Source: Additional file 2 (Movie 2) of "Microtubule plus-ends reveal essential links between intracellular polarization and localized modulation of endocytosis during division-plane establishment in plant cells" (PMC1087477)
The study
The authors use live confocal time-lapse imaging of cultured tobacco BY-2 cells expressing fluorescent microtubule markers to study microtubule behaviour in interphase and through cell division, and how plant cells set their division plane.

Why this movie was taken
It belongs to the basic description of microtubules in interphase cells, before the dividing cells are examined. The cell is untreated and co-expresses two markers: GFP-AtEB1 (green), a fusion of the Arabidopsis EB1 protein used as a microtubule plus-end marker, and YFP-MAP4 (red, false colour), which decorates microtubules along their length. There appear to be three side-by-side panels of the same field: green alone, red alone, and the two merged, where overlap looks yellow to orange. The movie has 35 frames covering 3.75 min of real time (about 6.5 s per frame if evenly spaced), played 90 times faster. No clock or scale bar is visible in the frames seen.

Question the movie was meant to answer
Where is the green signal relative to the red microtubules over time, and how do individual microtubules behave in relation to their neighbours?

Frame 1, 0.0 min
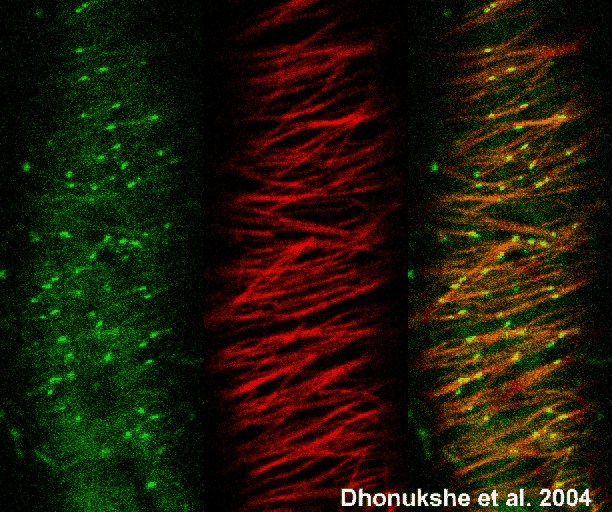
This is the cortex of an interphase tobacco BY-2 cell, where microtubules lie just beneath the plasma membrane. From other work, plant cells build this array without centrosomes: microtubules start at scattered sites, mostly on existing microtubules (PMC13550708), and their plus ends alternate between growth and shrinkage. The array guides cellulose synthases and so helps set the direction of expansion. EB1 recognises the freshly assembled, GTP-like tubulin at a growing end and drops off when growth stops, so a GFP-AtEB1 spot should mark a growing tip, while YFP-MAP4 shows the whole polymer.

The cell holds a dense, roughly parallel array, transverse to oblique to what is probably its long axis. MAP4-labelled strands vary in thickness and brightness, and the thickest are probably bundles; others converge or cross at shallow angles. Dozens of short AtEB1 spots, roughly a hundred or more, are scattered through the array rather than radiating from one centre, and most sit on MAP4-labelled strands, several in a row along one oblique strand. Many microtubules are therefore probably growing at once, some along neighbours. Fainter AtEB1 signal between spots is probably unbound protein and weak binding along the lattice: in the authors' companion movie of GFP-AtEB1 in an interphase cell, faint filaments also show between the spots. YFP bleed-through could add to it here. The following frames must show whether the spots move, which way, and whether they track existing microtubules.

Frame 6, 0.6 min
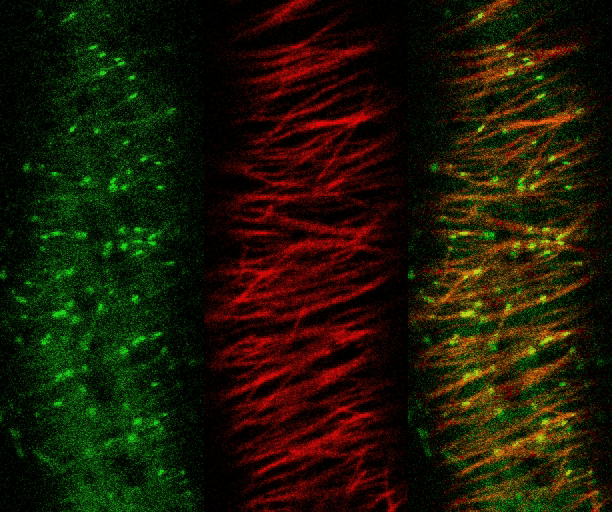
Microtubules in this cortex are growing at their AtEB1-marked ends while the array around them keeps its overall orientation. On a nearly transverse strand near the left flank at mid-cell, two AtEB1 spots advance the same way, one behind the other. The leading spot now carries little MAP4 signal, as expected for a freshly assembled tip. Successive growing ends sharing a strand suggest that new microtubules extend along older ones, though this resolution cannot show whether they touch. Two spots at the cell's edge stay put, so they are probably not growing ends.

Parts of the array are also being remodelled. The long oblique strand at mid-cell has lost most of its upper stretch, leaving a short lower segment, probably by depolymerisation, although drift out of focus is possible. A steeper strand has appeared below it, crossing the main alignment. The first few frames look identical, probably a held title image, so I would not calculate growth rates from this interval.

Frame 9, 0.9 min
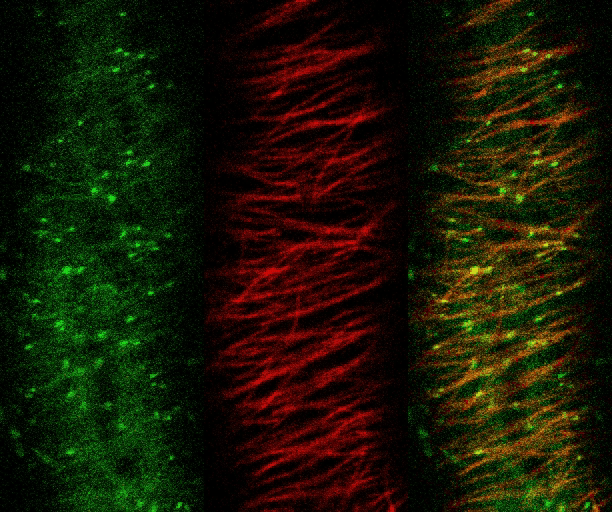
Growing microtubule ends in this cortex extend steadily and in both directions along the array. Near the top of the field, a loose group of AtEB1 spots moves together toward the right flank along the oblique alignment, with similar steps from frame to frame. Just below, toward the left flank, another spot tracks the opposite way, so neighbouring microtubules here have mixed polarity, as expected if they start at scattered sites.

The steep microtubule at mid-cell shows what can happen when a growing end meets differently aligned neighbours. Its MAP4-labelled shaft lengthens toward the top of the cell with AtEB1 near its tip; the AtEB1 signal then hooks sideways and fades to a faint arc. Probably the tip bent toward the prevailing alignment, then slowed or left focus. Other plant work describes such shallow-angle capture and bundling, but MAP4 does not clearly resolve a new bent segment here. The two edge spots remain fixed, supporting the view that they are not growing ends.

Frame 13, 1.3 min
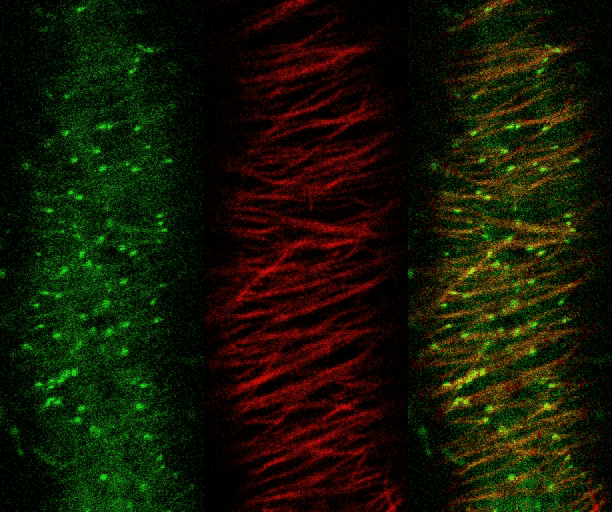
Microtubules that cross the main alignment are turning over, while the aligned bundles keep gaining growing ends. The steep microtubule at mid-cell loses its MAP4-labelled shaft soon after its AtEB1 signal faded. The stretch nearest the tip goes first and the older stretch follows by the next frame, as expected if growth stopped and the microtubule shrank back from its plus end, though loss of focus is possible. No bent segment stays attached to it, which weakens my earlier suggestion that its tip turned into the array.

Higher in the cell, two more steep microtubules leave the aligned strands side by side. Their AtEB1 spots separate and advance toward the bottom of the field, each trailed by a short, weak MAP4 strand, across a gap that holds few transverse microtubules. One stops within the gap and the other at about the edge of the next transverse strand. Both lose AtEB1 by the end, leaving only a faint stub of one, so neither is seen to cross a neighbour below the gap; meeting that strand could have stopped the second.

In contrast, several AtEB1 spots now line up along the oblique strand at mid-cell, which stands out more clearly, and a tight row marks another strand near the lower left flank. Several microtubules are probably growing within each bundle, reinforcing it. The bundle could outlast its individual members, but these frames do not test that.

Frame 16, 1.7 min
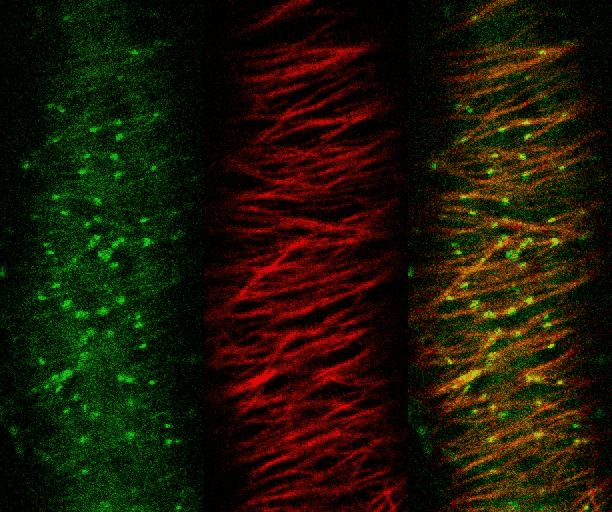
Bundles are persisting and gaining branches in this cortex, while the isolated steep microtubules fail to last. The last faint stub of the steep pair high in the cell is gone almost at once, so it probably depolymerised or left focus.

In the lower cell, the thick strand near the left flank keeps AtEB1 clustered along it in every frame, and its MAP4 signal stays stronger than its neighbours'. That fits several microtubules growing side by side. MAP4 steps up everywhere in the last frame while AtEB1 does not, which is a change in detection rather than new polymer.

A steeper strand now links this bundle to the one above. Its MAP4-labelled end starts as a short spur near the lower bundle and advances frame by frame until it meets the upper strand, with AtEB1 spots following one another in that direction. The microtubules in the link therefore grow from the lower bundle toward the upper one. They may have branched from the bundle, as many new cortical microtubules do in other plant cells (PMC4203123), though the starting point is hidden in its brightness.

The oblique mid-cell strand remains although the AtEB1 spots along it have changed position, modest support for bundles outlasting individual growth episodes.

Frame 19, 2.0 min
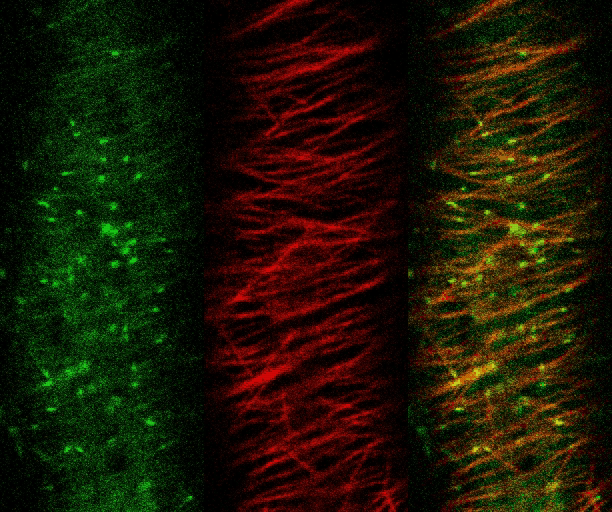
Growing microtubules are now crossing the main alignment in several parts of this cortex, while others extend along existing tracks. High in the cell near the left flank, an AtEB1 spot advances in small, successive steps toward the bottom of the field, and a thin MAP4-labelled strand becomes visible behind it. A second spot nearer the thick lower bundle does the same, its trailing strand slanting against the array until the tip reaches the bundle's edge. Whether it joins, crosses or stops there is not yet visible. Two more steep strands appear below the bundle. Each carries AtEB1 at its upper end and that end advances, so these microtubules grow toward the bundle from the other side.

At the top of the array, by contrast, an AtEB1 spot moves steadily toward the left flank along an already labelled strand, which suggests growth along an older microtubule.

The oblique mid-cell bundle persists but dims along its lower half, probably as members depolymerise. Growing ends also leave its upper end: AtEB1 climbs from there toward the transverse strand above, while another spot advances along that strand toward the right flank, and the two groups converge into one cluster. The branch that linked the lower bundles thins and fades. So bundles are both gaining and losing microtubules.

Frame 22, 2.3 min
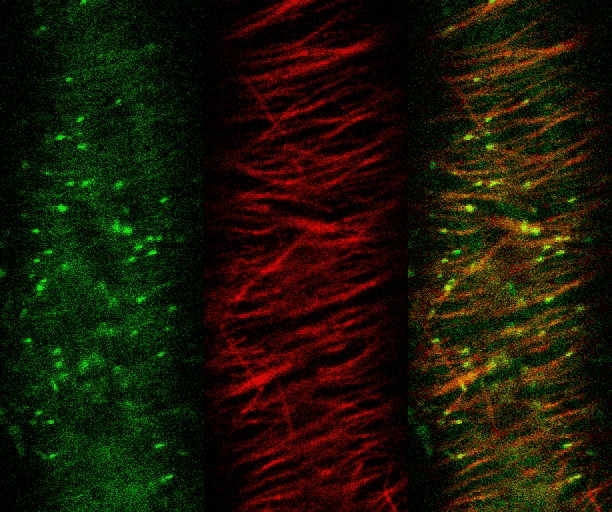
Several growing microtubules are extending together in this cortex, at similar rates and along existing tracks. Right of the mid-cell junction, four AtEB1 spots advance toward the right flank in nearly equal steps, keeping their spacing, so their ends are probably growing independently at similar speeds. The cluster that converged at the junction creeps the same way along the transverse strand and resolves into at least two spots, while MAP4 brightens there and a labelled link now joins the oblique strand to it. Ends that left the oblique bundle probably turned and now grow along the transverse one. Another AtEB1 spot travels down the oblique bundle toward the left flank.

The crossing microtubules diverge in fate. High near the left flank, the steep strand straightens and persists to an aligned strand, but no AtEB1 spot clearly continues beyond it; its tip may have paused. At the thick bundle, the microtubule that came from above seems to cross: AtEB1 lies on the bundle in line with its path, then a spot emerges from the lower edge. Other spots on the bundle make this match probable rather than certain. From below, the steep strand's growing end reaches the bundle's underside and its AtEB1 fades, while the segment farther down disappears, probably by depolymerisation. The thick bundle itself keeps strong MAP4 although its AtEB1 row thins, again suggesting bundles outlast bouts of growth.

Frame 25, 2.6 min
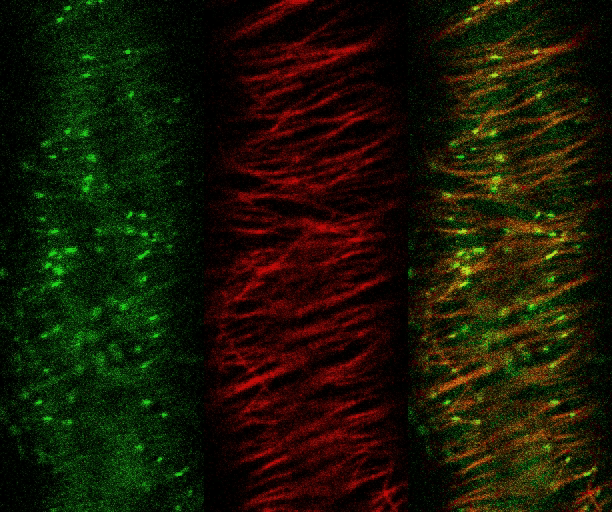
A microtubule that ran into the thick bundle is lost quickly here, another that crossed it keeps growing, and growth continues along the aligned strands. The steep strand below the bundle, whose tip had just reached the bundle's underside, loses nearly all its MAP4 signal between two successive frames, at least eight times the length an AtEB1 spot gains in that time. This fits catastrophe and rapid shrinkage, though a shift out of focus could look similar. In Arabidopsis, most catastrophes follow such encounters (PMC4715342), so the collision may have caused it. The AtEB1 spot that emerged from the bundle instead moves on obliquely toward the bottom of the cell. The steep strand high near the left flank fades more gradually, its lower part last, so the pause I suggested did not lead to lasting stability.

The AtEB1 cluster at the mid-cell junction spreads into several growing ends moving toward the right flank, two of them taking a separate track above the others. MAP4 dims at the junction, so the brightening was short-lived. Other AtEB1 spots near the lower oblique bundle also advance toward the right flank, opposite to the earlier spot there, so it probably contains microtubules of both polarities. The thick bundle persists with few AtEB1 spots.

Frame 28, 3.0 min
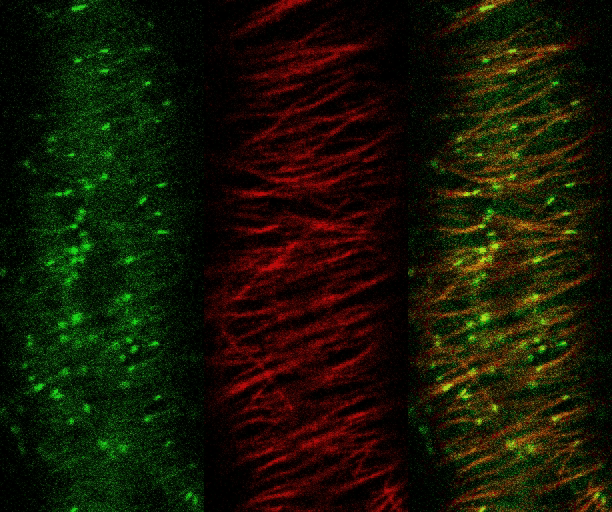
The microtubule lying across the main alignment keeps extending beyond the thick lower bundle instead of being captured by it. Its AtEB1 spot on the far side advances obliquely toward the bottom of the cell, and a thin MAP4-labelled strand stretches back from it across the bundle, which confirms that the same microtubule spans both sides. Its shaft is still visible beyond the bundle at the end, so crossing microtubules are not always lost as promptly as the one in my last note. The strands may lie at slightly different depths, which would allow crossing without contact.

Along the array, growth remains steady and has mixed polarity. Several AtEB1 spots near the top, the mid-cell cluster and a group nearer the right flank all advance toward that flank in similar steps. Just below this group, another spot moves the opposite way. AtEB1 spots also reappear on the thick bundle after its quiet spell, so it is probably gaining polymer again, although MAP4 does not brighten there. The bundle's persistence through this lull supports the idea that it outlasts individual growth episodes.

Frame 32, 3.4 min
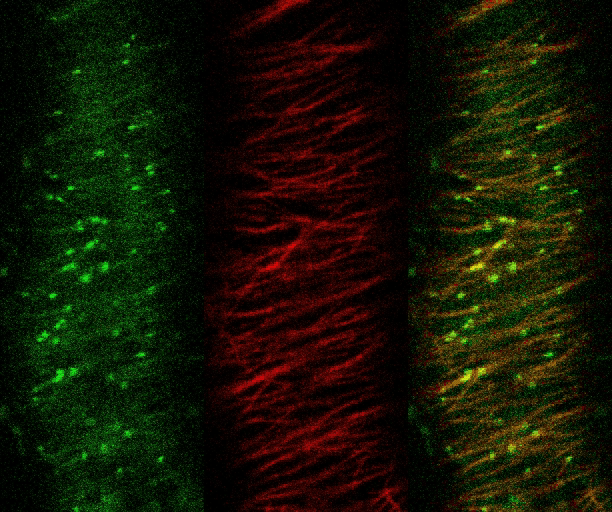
Two neighbouring microtubules near the right flank, just above mid-cell, grow past each other in opposite directions. One AtEB1 spot advances toward that flank and the other toward the cell's middle, in nearly equal steps, and neither visibly pauses as they pass. This is the clearest sign yet that neighbouring tracks have opposite polarity, though this resolution cannot show whether the two touch.

Bundles are also being rebuilt. The oblique mid-cell strand, which had dimmed, regains strong MAP4 signal along its upper half, up to its junction with the transverse strand, while AtEB1 spots become more clearly strung along it, some creeping toward the junction. Its lower half stays weak. The thick lower bundle likewise gathers bright AtEB1 spots, and its MAP4 now strengthens by about a fifth relative to the whole array, supporting the renewed growth I inferred last time. New polymer is probably extending along surviving members, although rebundling of existing microtubules could contribute.

The crossing microtubule beyond that bundle grows a little farther, then loses its AtEB1 spot, and its shaft fades within a few frames, probably by depolymerisation. It had been followed for about a minute and a half, so escaping capture gave it a longer run but not lasting stability.

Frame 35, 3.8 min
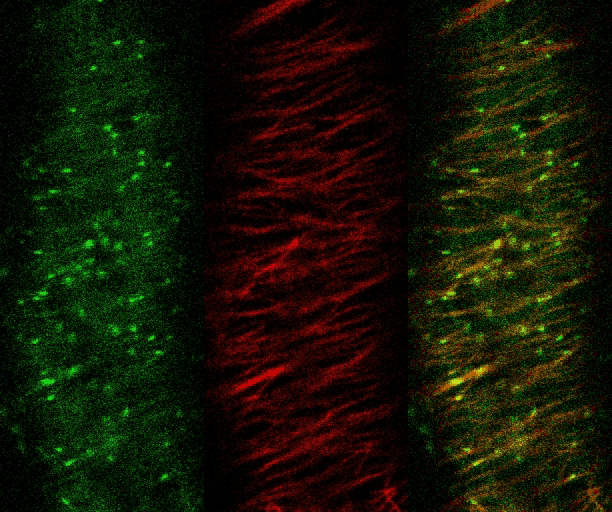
Growing microtubules continue to pass one another in this cortex without stopping. At mid-cell near the right flank, one AtEB1 spot advances toward that flank while another moves toward the cell's middle. They pass in nearly equal steps, repeating the antiparallel growth I described last time. Lower down, a single bright AtEB1 spot resolves into two that separate in opposite directions; two ends may have overlapped as they passed, but a new microtubule starting there is also possible.

The bundles diverge. The thick lower one keeps AtEB1 along it and its MAP4 strengthens further relative to neighbouring strands, fitting added polymer, though tighter packing could contribute. The oblique mid-cell strand instead pulls back from its junction as AtEB1 fades there, so the connection I described as rebuilt was short-lived, probably lost by depolymerisation.

Across the movie, the overall alignment outlasts individual growing ends and most crossing strands. Aligned tracks are repeatedly reused, but whether neighbours touch remains unresolved.

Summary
The interphase cortex maintains an ordered microtubule array while its members turn over. From the start, AtEB1 spots are scattered through a transverse-to-oblique array, as expected for dispersed growth without a centrosome. Spots advance along labelled strands from 0.6 min and run both ways by 0.9 min, so polarity is mixed. Microtubules crossing the alignment fare differently. A steep one at mid-cell and two higher up appear and vanish at 0.6–1.4 min. A branch grows from the thick lower bundle to the strand above by 1.7 min, then fades by about 2.0 min. One steep microtubule grows to the underside of the thick bundle and loses almost all its MAP4 signal between successive frames just after 2.3 min, probably by catastrophe. Another, first followed at 1.7 min, probably passes the same bundle by 2.3 min, grows on until about 3.1 min and fades by 3.4 min. The thick bundle gathers AtEB1 from 1.3 min, persists through a quiet spell around 2.6 min, then regains AtEB1 and stands out strongly in MAP4 at 3.8 min. The oblique mid-cell bundle dims, recovers in its upper half, then pulls back from its junction. Overall alignment therefore survives local assembly and loss, though some disappearances could be focus changes.

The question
Partly answered. AtEB1 lies mostly as short spots on MAP4-labelled strands and moves along them, sometimes leading a newly visible shaft (0.6, 0.9, 1.3, 2.0 and 3.0 min), so it marks growing ends rather than whole microtubules. Fainter signal between spots and fixed edge spots are exceptions. Microtubules often grow along existing tracks, several in succession (0.6, 1.3, 2.3 min), in the same or opposite directions (0.9, 3.4, 3.8 min). Others branch, cross or stop at neighbours, and most of those crossing steeply are soon lost. The movie does not resolve whether neighbours touch, so physical bundling and capture remain inferences, as does depolymerisation versus loss of focus.

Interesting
1. Crossing microtubules seem shorter-lived than aligned strands, which could mean that the array selects against discordant members. Two that met the same bundle differed: one was lost on reaching it, the other passed and lasted about a minute and a half in all. In Arabidopsis, steep encounters end in crossing or catastrophe, crossing being commoner, and most catastrophes follow encounters (PMC4715342). Confidence is moderate: few were followed, and bundles hide individual losses. Lifetimes could be measured by angle with faster imaging in thin optical sections, with and without katanin inhibition, to separate severing from catastrophe.

2. The thick lower bundle gathers growing ends repeatedly, with a lull between. Surviving members may serve as tracks, or the site may favour nucleation or rescue; the branch that grew away from it hints at nucleation. I am fairly sure of the recurrence, unsure of the cause. A γ-tubulin marker and photobleached marks would separate these. MAP4 can itself stabilise microtubules, so a tubulin label is a needed control.

3. Neighbouring AtEB1 spots sometimes advance as a cohort, keeping their spacing (0.9, 2.3 min). Similar growth rates probably suffice: among 179 ends that could be followed for at least five frames, speeds are narrowly spread and equal in both directions, and close neighbours share a direction no more often than chance. Steady, straight growth was easiest to follow, so pauses are under-counted. Around mid-cell, however, about three quarters of followed ends grow toward the right flank, against just over half elsewhere. This may be a regional polarity bias; one cell is too few to be sure, and repeating the count in more cells would test it.

